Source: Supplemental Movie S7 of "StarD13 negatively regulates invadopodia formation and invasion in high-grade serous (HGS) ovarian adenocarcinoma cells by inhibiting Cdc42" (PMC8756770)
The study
The authors deplete StarD13, a GTPase-activating protein (GAP) reported to act on the small GTPases RhoA and Cdc42, in human ovarian cancer cell lines. They examine migration, adhesion, protrusion, matrix degradation and invadopodia (actin-rich, matrix-degrading protrusions).

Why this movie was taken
To follow RhoA activity in living SKOV-3 (ovarian adenocarcinoma) cells carrying a RhoA FRET biosensor. Top row: control, Luciferase siRNA. Bottom row: StarD13 siRNA. Columns, left to right: DIC (cell shape), CFP (biosensor donor fluorescence, shown green), and FRET ratio (FRET divided by CFP, in false colour; higher ratio means more active RhoA). No colour scale is shown, but warm colours and white presumably mean a higher ratio; whether both rows share one scale is not stated. Widefield fluorescence; the label says 60X objective (methods say 63X). The clock runs from 00:00:00 to 00:02:10 over 14 frames, about 10 s apart if read as h:min:s. No scale bar.

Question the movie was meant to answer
Where in the cell is RhoA active, how does this change over time, and does it differ between control and StarD13-depleted cells?

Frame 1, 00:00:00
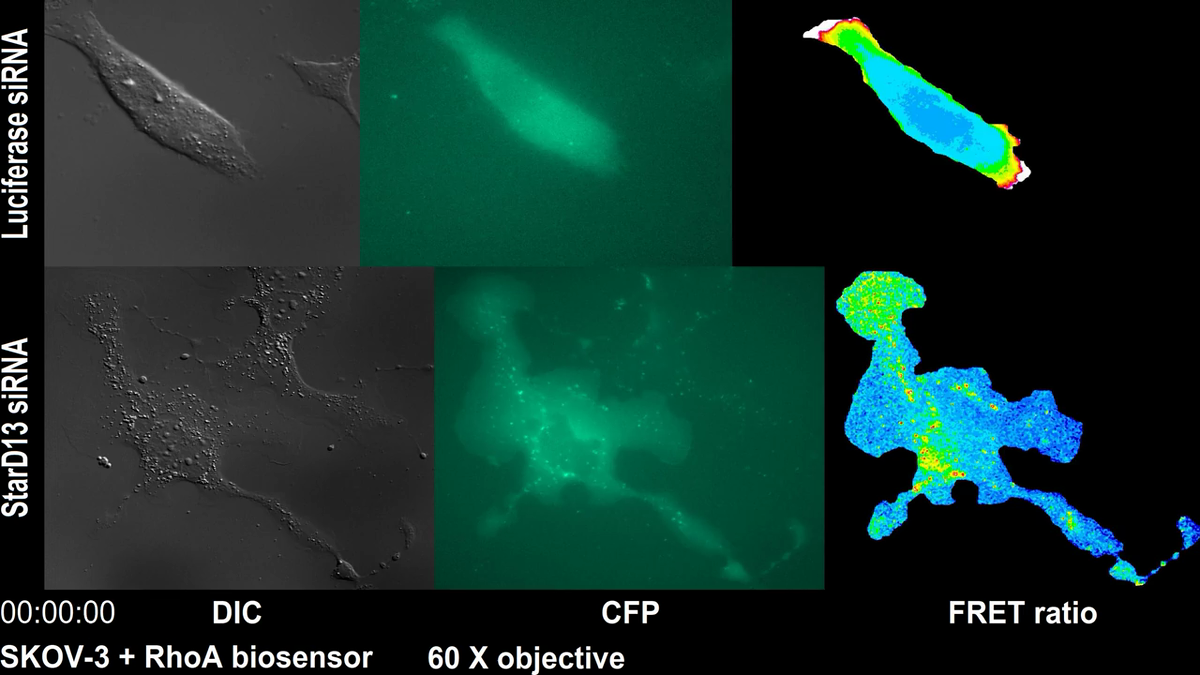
RhoA works as a membrane-associated switch: exchange factors load it with GTP, and GAPs such as StarD13 speed its return to the inactive GDP form. In other migrating cells, active RhoA drives actin assembly through formins and myosin contraction through ROCK, in protruding edges and in retracting tails, so where it is switched off matters as much as where it is switched on. In A549 lung cancer cells, StarD13 depletion left RhoA persistently active at tails that failed to detach (PMC7487901); the biosensor tests whether RhoA-GTP also persists or spreads here.

The control cell is spindle-shaped and appears to concentrate active RhoA at its two ends, with a graded fall to a low ratio over the cell body. The narrow end widens in DIC into a thin sheet at the field edge. Both ends are donor-poor, and dividing weak signals near an edge can create a false gradient (PMC8418531).

The StarD13-depleted cell has a branched form, with broad thin lobes and a long, narrow process that may be a tail being left behind. Its RhoA activity is patchy: raised in one end lobe and around the cell body, low in the other lobes, with no continuous active rim. Bright donor puncta sit on the granules seen in DIC, and most coincide with ratio hot spots. Similar puncta lie over the granular neighbouring cell, which has little diffuse sensor, so granule autofluorescence could explain them as well as trapped sensor. One cell per condition and possibly different scales rule out comparing absolute activity.

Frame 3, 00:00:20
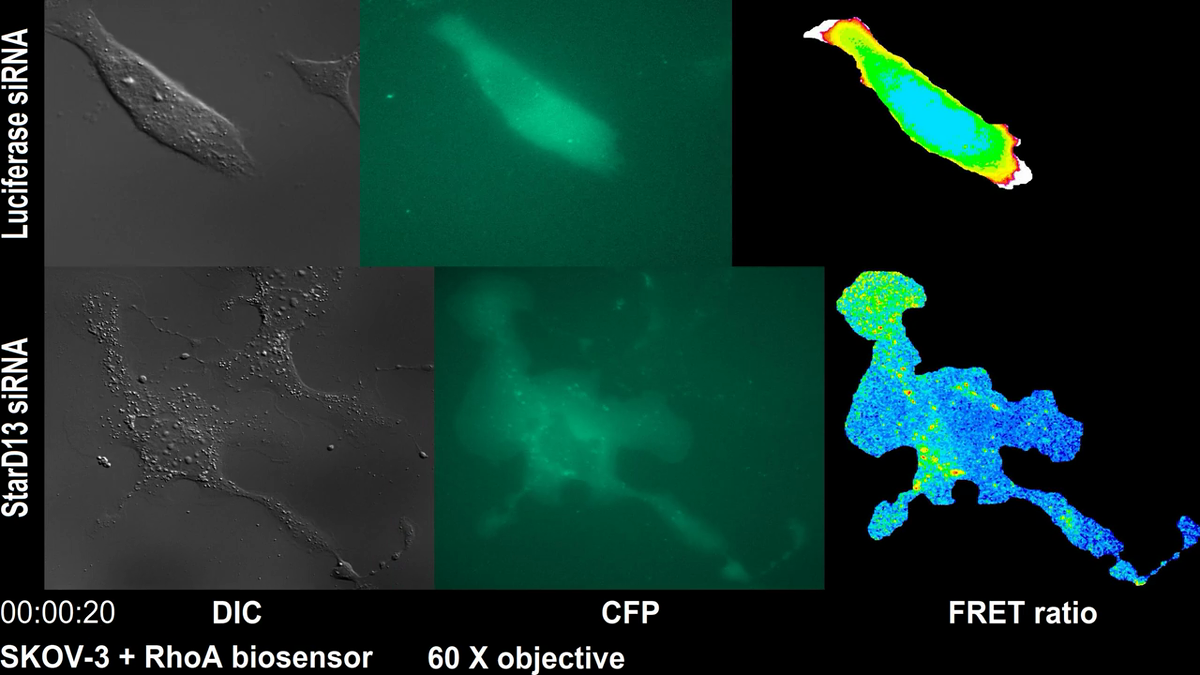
The control cell either raises RhoA activity throughout its length or loses donor signal faster than FRET signal. Its ratio climbs step by step, with the high zones at both ends and margins spreading inward and the low core shrinking. RhoA could load with GTP this fast, but a local signal would be expected to favour one region, whereas here the existing gradient shifts up as a whole while the cell keeps its shape. Its displayed donor does not dim, which gives bleaching no direct support, although display scaling could hide a small loss.

The StarD13-depleted cell swings as a unit: its ratio drops in every region at 00:00:10 and partly rebounds in most by 00:00:20. The end lobe nearly regains its starting level, while the lower body, where the puncta are densest, does not. GEFs and GAPs act locally on membranes, so a cell-wide drop and rebound within 20 s is more likely a focus or background change than RhoA cycling. No lobe visibly extends or retracts. Its donor puncta lose more than half their contrast and soften, and bright specks outside the cell fade with them, as fine threads sharpen in DIC. A focus shift, along with bleaching, therefore explains much of this. The different trends do not yet show a StarD13 effect.

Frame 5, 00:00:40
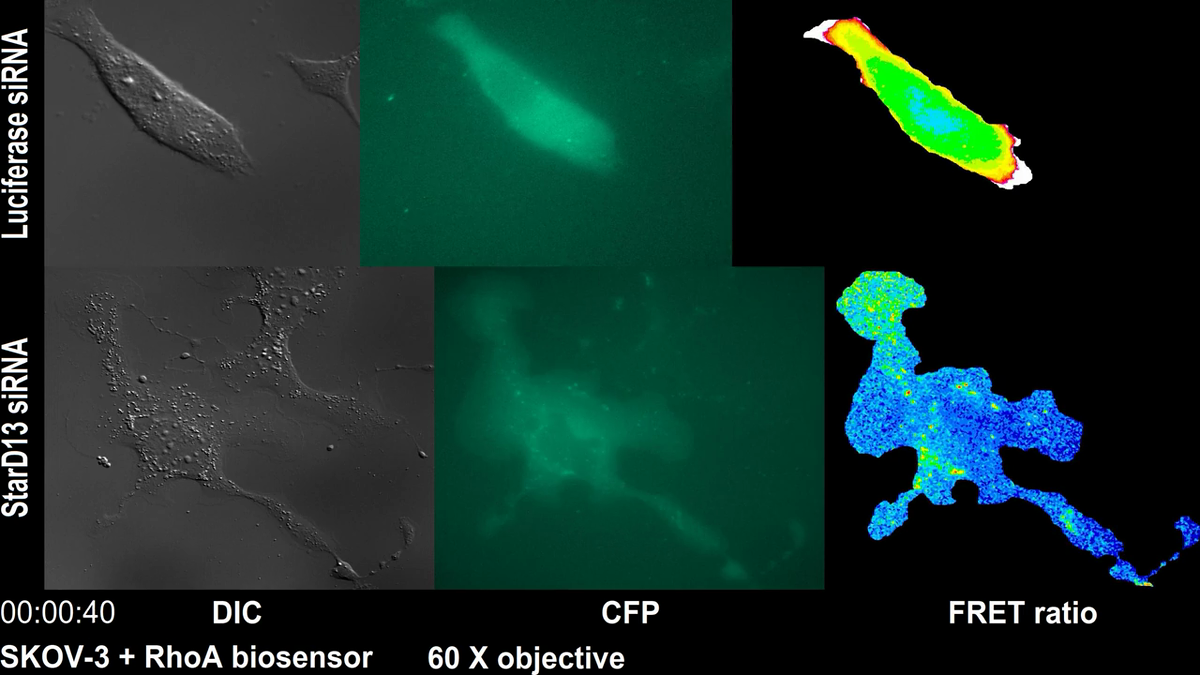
The control cell's ratio keeps rising along the same gradient: the low core contracts to a small central patch, while the ends stay at the top of the scale. A spreading RhoA wave would change the pattern; here each zone simply moves up a step, still without a shape change. Its displayed donor signal still does not clearly dim, so bleaching remains without direct support, although display scaling could hide a small loss.

The StarD13-depleted cell drops again in every region at once at 00:00:30, then holds nearly level to 00:00:40. The central body, side lobe and tail reach lower values than before, and the end lobe falls with them but remains highest. Donor bleaching alone would raise the ratio, so this fall needs real RhoA inactivation, faster acceptor loss, or a focus or background error. A single step shared by lobes, body and tail favours the error, and the donor dims throughout, by roughly a third above background since the start. If the fall is real, other GAPs could still switch RhoA off without StarD13. No lobe or tail visibly moves in response.

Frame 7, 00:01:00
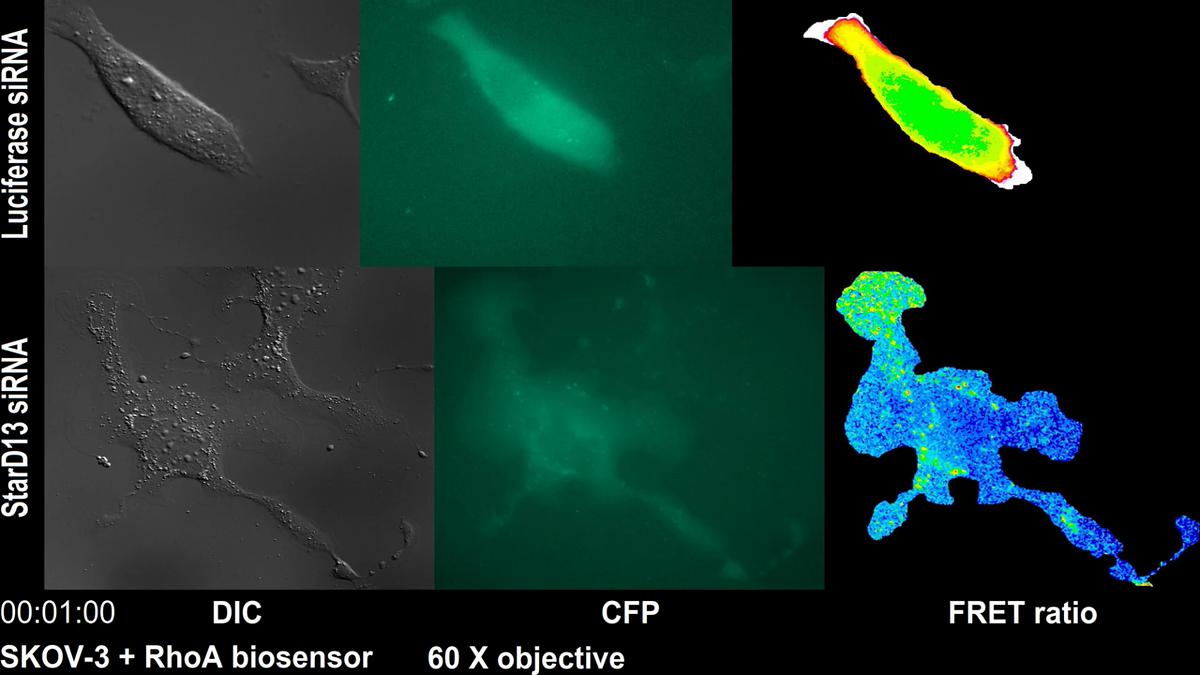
The control cell's sensor ratio keeps rising as one gradient: the lowest central patch is gone by 00:00:50, and by 00:01:00 the raised margin has widened inward while the ends stay at the top of the scale. The cell holds its outline, with no sign of the contraction that widespread RhoA-ROCK signalling could eventually drive, though a minute may be too short to see it. The displayed donor still does not clearly dim, so a real rise in RhoA-GTP and slow sensor or background drift both remain possible.

The StarD13-depleted cell's ratio pauses in its decline. It lifts nearly everywhere at 00:00:50, then slips back together by 00:01:00. The body and side lobe return to their 00:00:40 level, while the end lobe, the large lobe beside the body, the short process and the tail stay slightly higher, with the largest gain along the end lobe's outer margin. This argues against progressive RhoA shutdown and for a fairly stable regional difference, although that margin is donor-poor and sensitive to background. The lobes hold their edges, but the thick body edge between the short process and the tail has crept inward by about 3% of the body's width since the start. This could be slight myosin-driven retraction, yet it is steady and does not follow the ratio swings.

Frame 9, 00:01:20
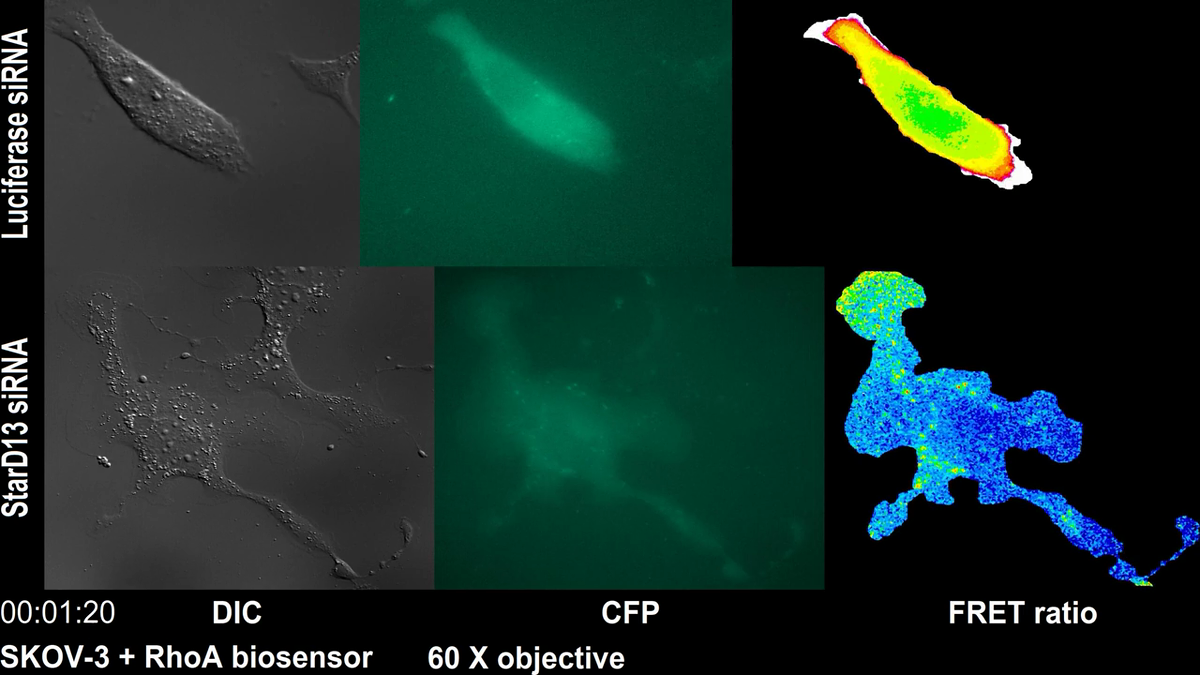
The StarD13-depleted cell sharpens its internal contrast within another cell-wide swing. Its ratio falls in every region at 00:01:10 and recovers in nearly all by 00:01:20. The side lobe and body settle below their 00:01:00 level, and the end lobe as a whole only about regains it; just the lobe's outermost margin ends higher. RhoA-GTP could be building at that edge while other GAPs hold it down elsewhere, but the margin neither extends nor pulls back. It lies close to the edge of the field, where the donor background falls away, and the ratio declines fairly smoothly from there across to the side lobe and tail. Uneven background is therefore a strong alternative. Body hot spots keep their places among the granules but weaken as donor puncta fade, fitting granule signal better than moving RhoA signals. The thick lower body edge creeps slightly further inward, still without matching the swings.

The control cell continues its slow, uniform climb, leaving only a small, broken low patch in its centre. It still shows no clear contraction. Debris on the substrate and the neighbouring cell begin to blur while granules in the cell body stay sharp, so focus is probably rising away from the substrate, and the drift explanation gains weight.

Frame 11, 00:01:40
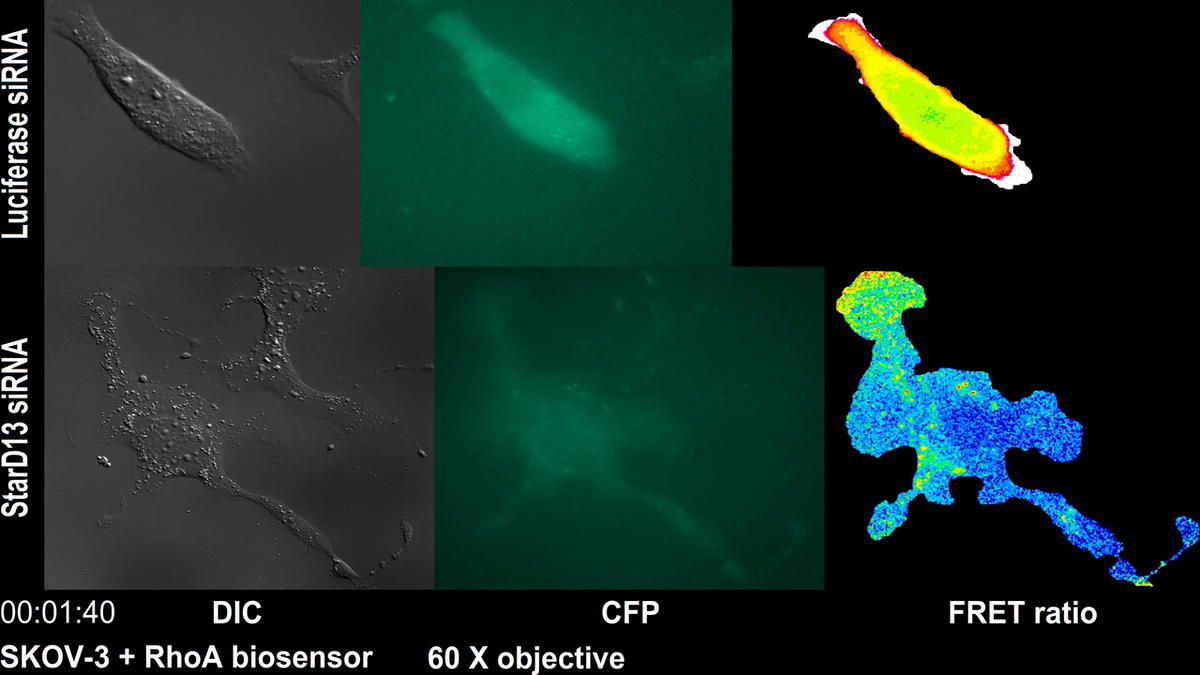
The StarD13-depleted cell strengthens one polarised zone of apparent RhoA activity, but as the strongest part of a rise shared by nearly the whole cell. Its end lobe edges up at 00:01:30 and steps up at 00:01:40, highest along the outermost margin. The body, side lobe, tail and short process lift at the same moment from lower values, so the contrast widens mainly because the lobe gains most. In DIC this lobe is a thin, faintly outlined sheet around the tip of a granule-filled arm, like a lamella. In other migrating cells, RhoA-GTP at such margins can accompany protrusion or retraction, and losing a GAP could let it build up there. But the sheet's edge neither advances nor retracts, and its donor is close to background, where further dimming can push the ratio up without any RhoA change. Its donor puncta keep fading without becoming blurrier, so continued bleaching accounts for them better than further loss of focus.

The control cell continues its uniform climb, with only scattered specks left of its low core and no clear change in shape. Its displayed donor is now slightly dimmer and its surroundings blurrier. This still fits slow drift as well as activation.

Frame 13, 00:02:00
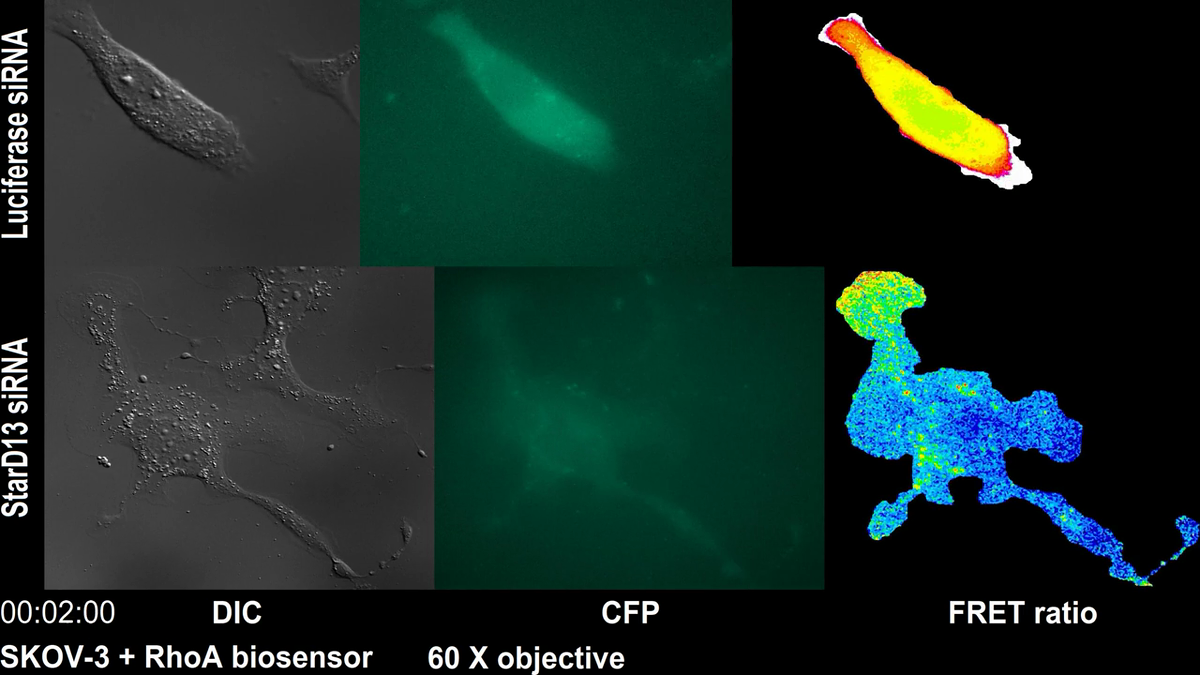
The StarD13-depleted cell keeps its polarised pattern while its ratio again moves up and down as a whole. Every region dips at 00:01:50 and recovers by 00:02:00. A synchronised swing within 10 s, repeating those seen earlier, is more likely a focus or background fluctuation than RhoA cycling. The end lobe finishes only slightly above its 00:01:40 level, still highest along its margin. What persists is the regional difference, and the lamella-like sheet still neither advances nor retracts, so no mechanical output confirms RhoA-GTP there.

The control cell continues its slow climb: the last low specks in its centre are gone by 00:01:50, and the intermediate-high zone widens inward. The climb slows even as its displayed donor dims, so simple donor loss does not track it well. Part of the saturated fringe at its narrow end drops out of the ratio image by 00:02:00, while the fringe at the broad end grows. The cell, its neighbour and substrate debris all drift slightly in the same direction, but the outer limit of the ratio image at the broad end does not follow, so this fringe probably covers vacated background. That weakens the case for end-specific activation.

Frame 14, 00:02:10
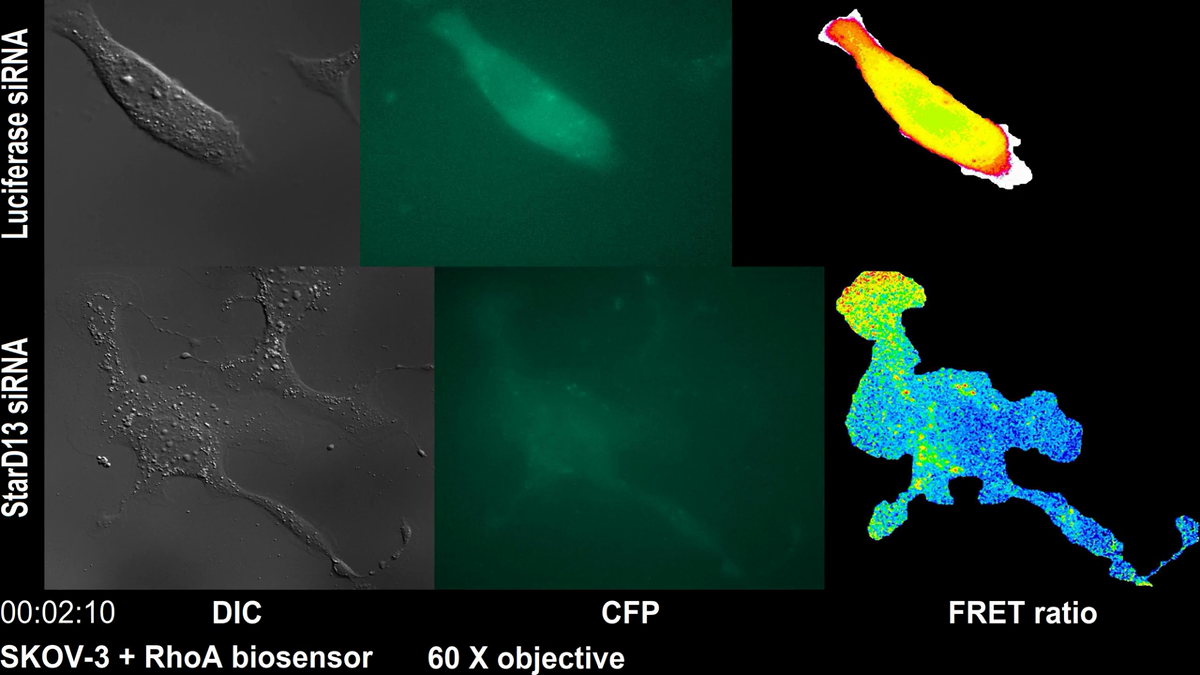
The StarD13-depleted cell's apparent RhoA activity rises everywhere at once, again without any lobe or tail visibly extending or retracting. The end lobe and the short process climb most, with the end lobe's highest ratio along the outer margin and raised signal reaching down into the arm. The body, side lobe and tail also step up, the last two back to about their starting values and the body to less than its own. A synchronised rise within 10 s as the donor dims further again suggests background or donor loss more than GEFs loading RhoA throughout the cell. The largest gains over the movie fall in donor-poor regions on one side of the field, as uneven background would predict. The hot spots around the body keep their places, as expected for granules.

The control cell barely changes: its central zone is at most slightly smaller, so its slow climb is nearly flat over this interval.

Over the whole movie, the regional pattern is the sturdiest result: ends and margins high in the control, one end lobe high after depletion. Even these zones are donor-poor, and the control's outermost saturated fringe is partly background. The temporal trends and any StarD13 effect remain unproven from one cell each.

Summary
RhoA cycles between GTP-bound and GDP-bound forms, and GAPs such as StarD13 speed its switch-off. In other cells, active RhoA drives formin-dependent actin assembly and ROCK-dependent contraction, so its location affects protrusion and retraction.

The spindle-shaped control cell starts with a high sensor ratio at both ends and a low ratio over its body (00:00:00). The ratio then rises throughout, fastest in the first 50 s: the low core shrinks by 00:00:40, reaches intermediate values by 00:01:20 and nearly levels off by 00:02:10. The gradient keeps its form and no clear contraction follows.

The branched StarD13-depleted cell starts patchy. Its ratio repeatedly moves up or down across the whole cell within 10 s, from 00:00:10 onward. The body falls and only partly recovers; the side lobe and tail fall and return to about their starting values by 00:02:10. One lamella-like end lobe stays highest and strengthens, first along its margin by 00:01:20, then more widely by 00:01:40 and 00:02:10. No lobe moves; only the thick body edge between the short process and tail creeps inward, by about 5% of the body's width. Donor fading, focus and background could explain the ratio trends.

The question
This movie answers the question partly. For location, 00:00:00 shows apparent RhoA activity at both control ends, while 00:01:40 and 00:02:10 show it concentrated in one end lobe after depletion. These zones are thin and donor-poor, and low signal at edges can create false ratio gradients (PMC8418531).

For timing, the control rises from 00:00:00 to 00:02:10; the depleted cell falls by 00:00:40, fluctuates, then rises mainly in its end lobe. Neither trend is securely biological: the control shifts as a whole while its focus drifts and, after 00:01:00, its donor dims; the depleted cell swings in synchrony while its donor dims throughout. In the study's Movie S8, the RhoA ratio of a StarD13-depleted cell rises across its body over the same time, so an early fall is not a consistent feature of depletion.

The patterns differ, but one cell each, different shapes and possibly different scales leave a StarD13 effect undemonstrated.

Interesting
1. The depleted cell's donor puncta lose about 70% of their contrast between 00:00:00 and 00:00:40, while granules persist in DIC. The puncta sit on those granules, and similar puncta overlie a neighbour with little diffuse sensor. They may be autofluorescent lysosome-like granules, or sensor trapped in endosomes or lysosomes. Specks outside the cell fade too, so defocus and bleaching explain much of the loss. Confidence that puncta exist is high, but their identity is unknown. Test with sensor-free cells, LAMP1 and Rab7 markers and a GTP-binding-dead sensor.

2. The depleted cell keeps a long tail ending in a curved, beaded thread, which neither breaks nor visibly shortens. StarD13-depleted A549 cells failed to detach their tails while RhoA stayed active there (PMC7487901). Here the tail shape would fit slow detachment, yet its ratio is among the lowest in the cell. Confidence is moderate in the shape and low in the cause, because the direction of migration is unknown. Test with hour-long imaging, paxillin labelling and StarD13 rescue.

3. The control cell's broad end leaves a saturated fringe that grows about sevenfold in area from 00:00:00 to 00:02:10. The whole field drifts slightly, and the end recedes only about 1–2% of the cell's length beyond that drift, while the ratio image keeps its outer limit there. Much of the fringe is therefore probably vacated background rather than active RhoA. Confidence is moderate. Test with a membrane marker and drift-corrected, frame-by-frame masks.

